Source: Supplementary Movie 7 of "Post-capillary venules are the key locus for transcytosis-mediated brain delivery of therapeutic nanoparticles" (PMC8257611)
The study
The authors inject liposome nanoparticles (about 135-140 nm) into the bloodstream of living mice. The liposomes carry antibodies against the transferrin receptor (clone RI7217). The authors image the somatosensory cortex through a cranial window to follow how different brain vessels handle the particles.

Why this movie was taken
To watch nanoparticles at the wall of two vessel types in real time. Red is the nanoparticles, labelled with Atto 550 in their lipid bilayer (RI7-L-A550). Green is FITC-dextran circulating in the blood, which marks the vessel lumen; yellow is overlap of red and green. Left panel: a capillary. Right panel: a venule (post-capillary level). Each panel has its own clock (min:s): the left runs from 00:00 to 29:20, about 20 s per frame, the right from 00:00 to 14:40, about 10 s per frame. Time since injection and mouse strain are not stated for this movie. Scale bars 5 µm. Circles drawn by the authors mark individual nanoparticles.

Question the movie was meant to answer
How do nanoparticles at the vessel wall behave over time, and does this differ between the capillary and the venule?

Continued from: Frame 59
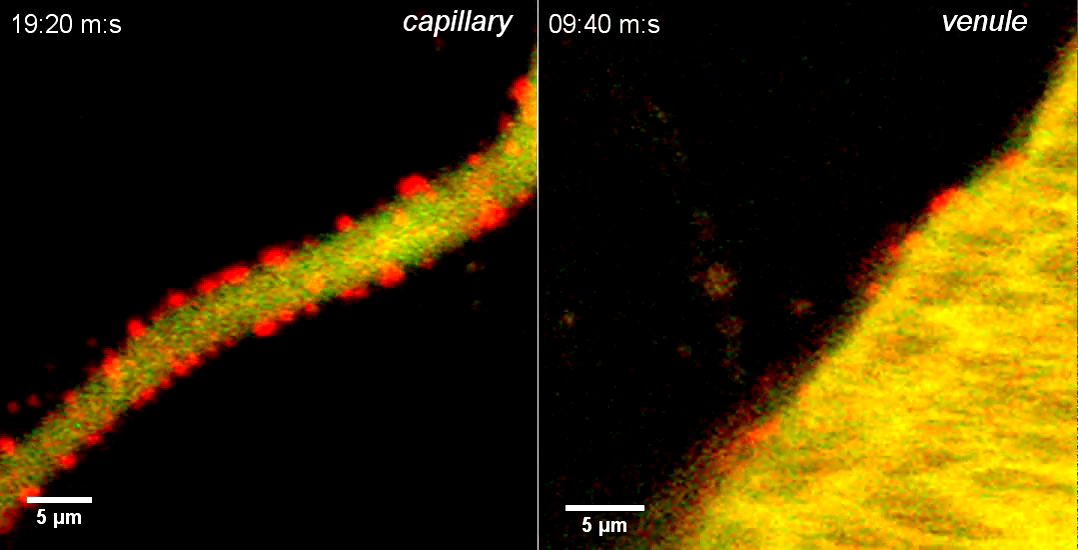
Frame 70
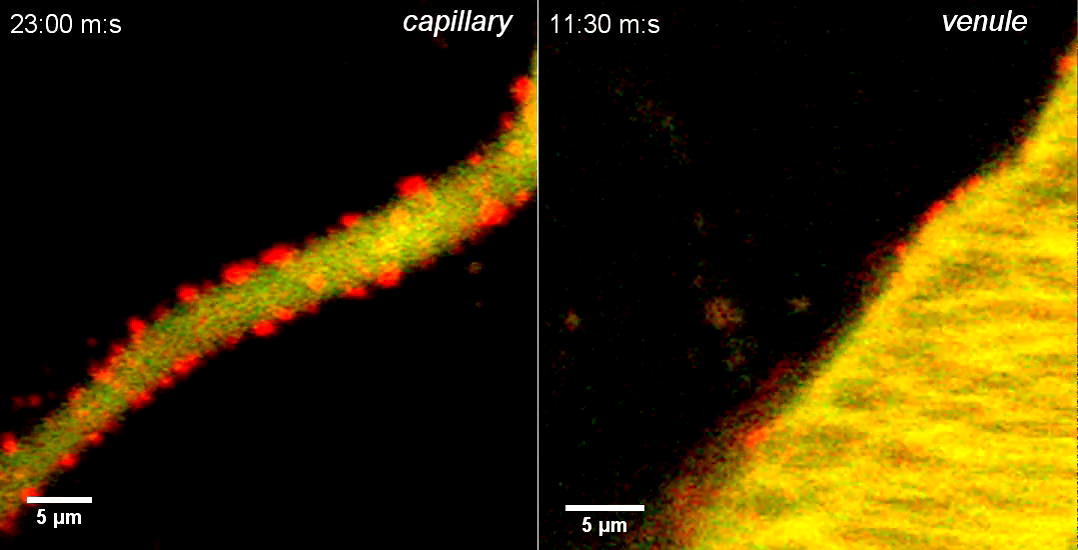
The venular endothelium moves its edge-held liposome spot back along the wall. The spot present since 08:40 reverses after 09:30, slides about 1.4 µm by 10:00 and can no longer be picked out by 10:10, probably lost against luminal signal or out of focus. Farther along, the long-standing bright patch persists but flattens from about 10:20, and by 11:30 a thin row of weaker Atto 550 puncta, about 3-4 µm long, lines the edge there, while a nearby wall spot stays put. The endothelium could be redistributing several bound or internalised liposomes along itself, but a small focal shift is also possible. No punctum separates outward.

In the tissue, a diffuse spot several micrometres from the venule creeps about 1.7 µm obliquely toward the vessel, roughly 15 nm per second, while two other tissue spots stay nearly still. Its signal in both channels suggests an autofluorescent lysosome, perhaps in a glial or perivascular cell process, rather than an escaped liposome, though a particle inside a cell cannot be excluded.

In the capillary, one upper-wall punctum moves about a micrometre along the endothelium by 22:00 and then pauses, while the elongated cluster beside it becomes more compact. Most others stay fixed and none leaves, so motion remains confined to the wall.

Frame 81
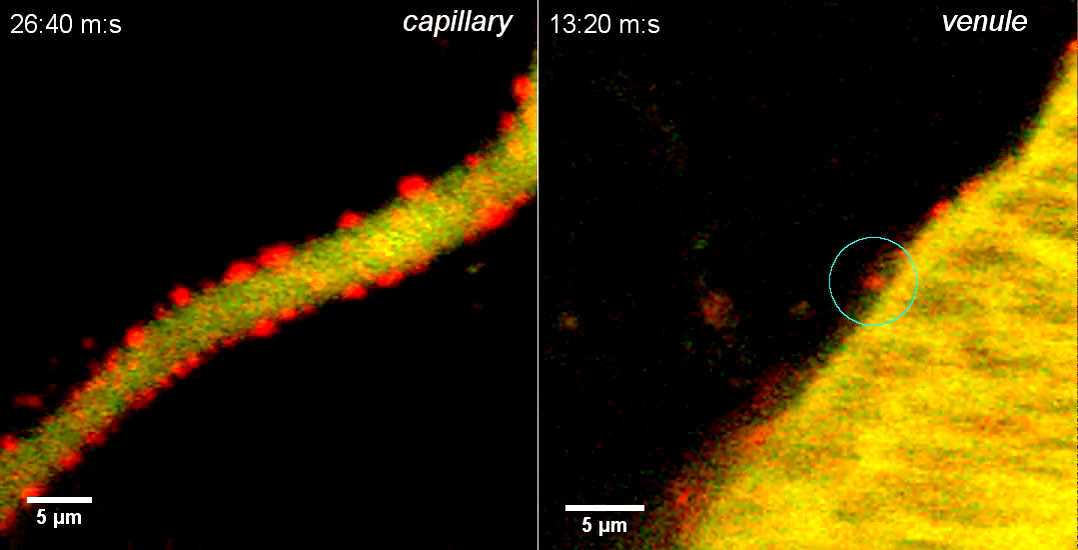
The venular wall again shows a liposome-containing spot just outside the dextran edge, now circled by the authors. It is absent at 12:50 but present at 13:00, about 0.7 µm beyond the edge, and stays in place to 13:20. A long-standing edge-held Atto 550 spot about 2.5 µm away weakens over the same period, but its fading begins by 12:30, before the new spot appears, and no intermediate position is seen. One particle jumping along the wall is therefore possible but not favoured. Emergence from beneath luminal signal at the wall, or entry into focus, fits as well. No passage into the parenchyma is seen.

The row of puncta farther along is again dominated by a compact spot, so its spread was probably redistribution or focus. The tissue spot that had crept toward the vessel has stopped.

The capillary endothelium retains its particles: the upper-wall punctum that had advanced along the wall slips back about half a micrometre, then pauses.

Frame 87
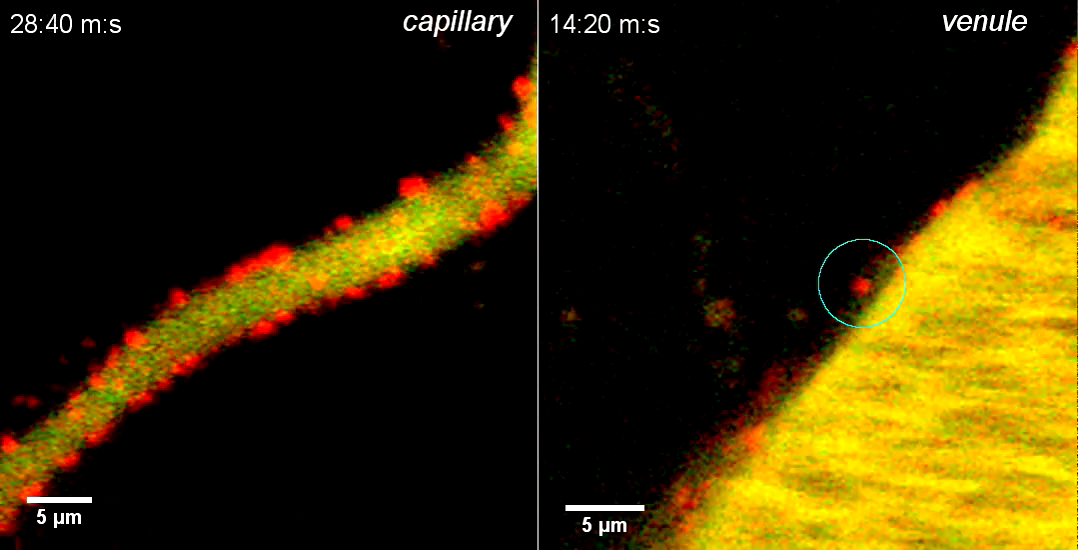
The venular wall keeps the circled liposome spot beyond the dextran edge, and it now creeps slowly instead of pausing. Over 60 s the Atto 550 spot moves about 0.7-0.8 µm in small, same-direction steps, mostly by 13:50, and becomes rounder and better separated from the lumen. Most of this is along the vessel, with at most about 0.4 µm outward, close to the jitter of nearby tissue spots. At roughly 12 nm per second it is much slower than the possible run before it. Intermittent endosomal transport or hindered movement just beneath the endothelium would both fit; the clearer gap favours a position deep in or behind the wall but may partly reflect focus. It is not seen entering the parenchyma.

The capillary endothelium again rearranges its particles only along itself. Neighbouring upper-wall puncta close into one elongated cluster from about 27:40, and a separate punctum slips about 0.7 µm along the wall. Most others stay fixed and none visibly departs.

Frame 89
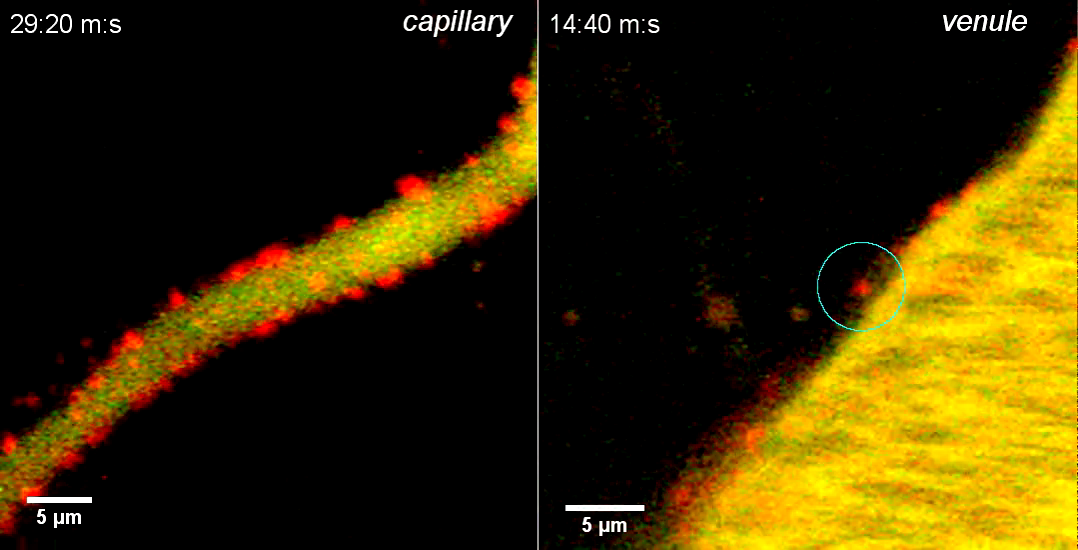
The venular wall ends the recording still holding the circled liposome spot beyond the dextran edge, and its slow creep has paused. Over 20 s the Atto 550 spot shows little net movement, while its gap to the lumen looks narrower by 14:40 because the dextran edge itself shifts. The wider gap I noted at 14:20 is therefore weak evidence of depth. Retention in an endosome, the basement membrane or a narrow perivascular space all remain possible.

The capillary endothelium also keeps its particles in place for 40 s, with only slight changes within the upper-wall cluster.

Across the movie, most capillary particles stay fixed or shuttle along the wall for nearly 30 min. Venular particles also slide along the wall, but one steps about a micrometre beyond the lumen edge, pauses for minutes and then runs along the vessel while moving farther out, and a second appears just outside the edge. This fits transcytosis favoured at venules, probably helped by space behind their endothelium, but with few tracked spots and no membrane label, the movie alone does not prove passage into the parenchyma.

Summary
Brain endothelial cells carry transferrin receptors, which the RI7217 antibodies let liposomes bind from the blood. The capillary endothelium already held many liposomes when recording began, and it retained most of them for 29:20. Some puncta crept 1-2 µm along the wall: one pair converged by 12:20 and stayed together, while another cluster separated and closed again (18:00-19:20). Retention therefore allowed local movement.

The venule contained more label in the blood and showed a hazier wall. Spots at its wall also slid 1-2 µm along it. At the slight bulge one spot joined a patch by 01:40; by 02:50 the signal there had separated into one spot at the dextran edge and one about 0.9 µm farther out. The outer spot stepped another 0.4 µm by 03:40 and paused for more than three minutes. It then ran about 2.4 µm, mainly along the vessel and about 0.7 µm outward, by 07:40, and became untraceable by 07:50. Another spot appeared outside the edge by 13:00, crept mainly along the vessel, and remained at 14:40. Endosomal transport, sliding along a tilted wall, a change of focus, and movement or trapping just beneath the endothelium could all contribute. Signal size alone cannot establish that each spot is a single liposome.

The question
Partly answered. Capillary particles mostly stayed at the wall, with small, sometimes reversible movements along it. A few venular spots sat outside the dextran edge and combined steps, long pauses and movement along the vessel (02:40-03:40, 05:20, 07:00-07:40 and 13:00-14:40). The authors label the first circled particle as transcytosed into the perivascular space. That reading fits, because its run left it about 2 µm beyond the dextran edge, and in another of their recordings a liposome released outside a venule by laser injury drifted at a similar net rate while those beside a capillary stayed put. Still, no particle was followed through a visible endothelium into the parenchyma. Dextran marks the lumen, not the abluminal membrane, and depth is uncertain. The movie shows one vessel of each type, few tracked venular spots, and different frame intervals, so it cannot establish a general difference or compare rates.

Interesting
First, a dextran-excluding body moved 5-6 µm along the venular wall between 03:00 and 03:20 with an Atto 550-rich rim. It was probably a leukocyte (moderate confidence), possibly carrying liposomes, as venular leukocytes do in another recording of this study. Labelling leukocytes and comparing liposomes without the antibody would test this.

Second, a diffuse spot in the tissue approached the venule, shifting roughly 6-7 µm over the movie if it is the same object throughout. Its signal in both channels suggests an autofluorescent lysosome moving in a glial or perivascular cell (low confidence). Imaging before injection and in microglial or macrophage reporter mice would help.

Third, Atto 550 puncta without evident dextran lay a few micrometres outside the capillary from the start and rearranged by 29:20. They could be on another vessel out of focus, in a pericyte or perivascular cell, or in tissue (low confidence). Three-dimensional stacks with endothelial and pericyte reporters, followed by electron microscopy of the same site, could locate them.

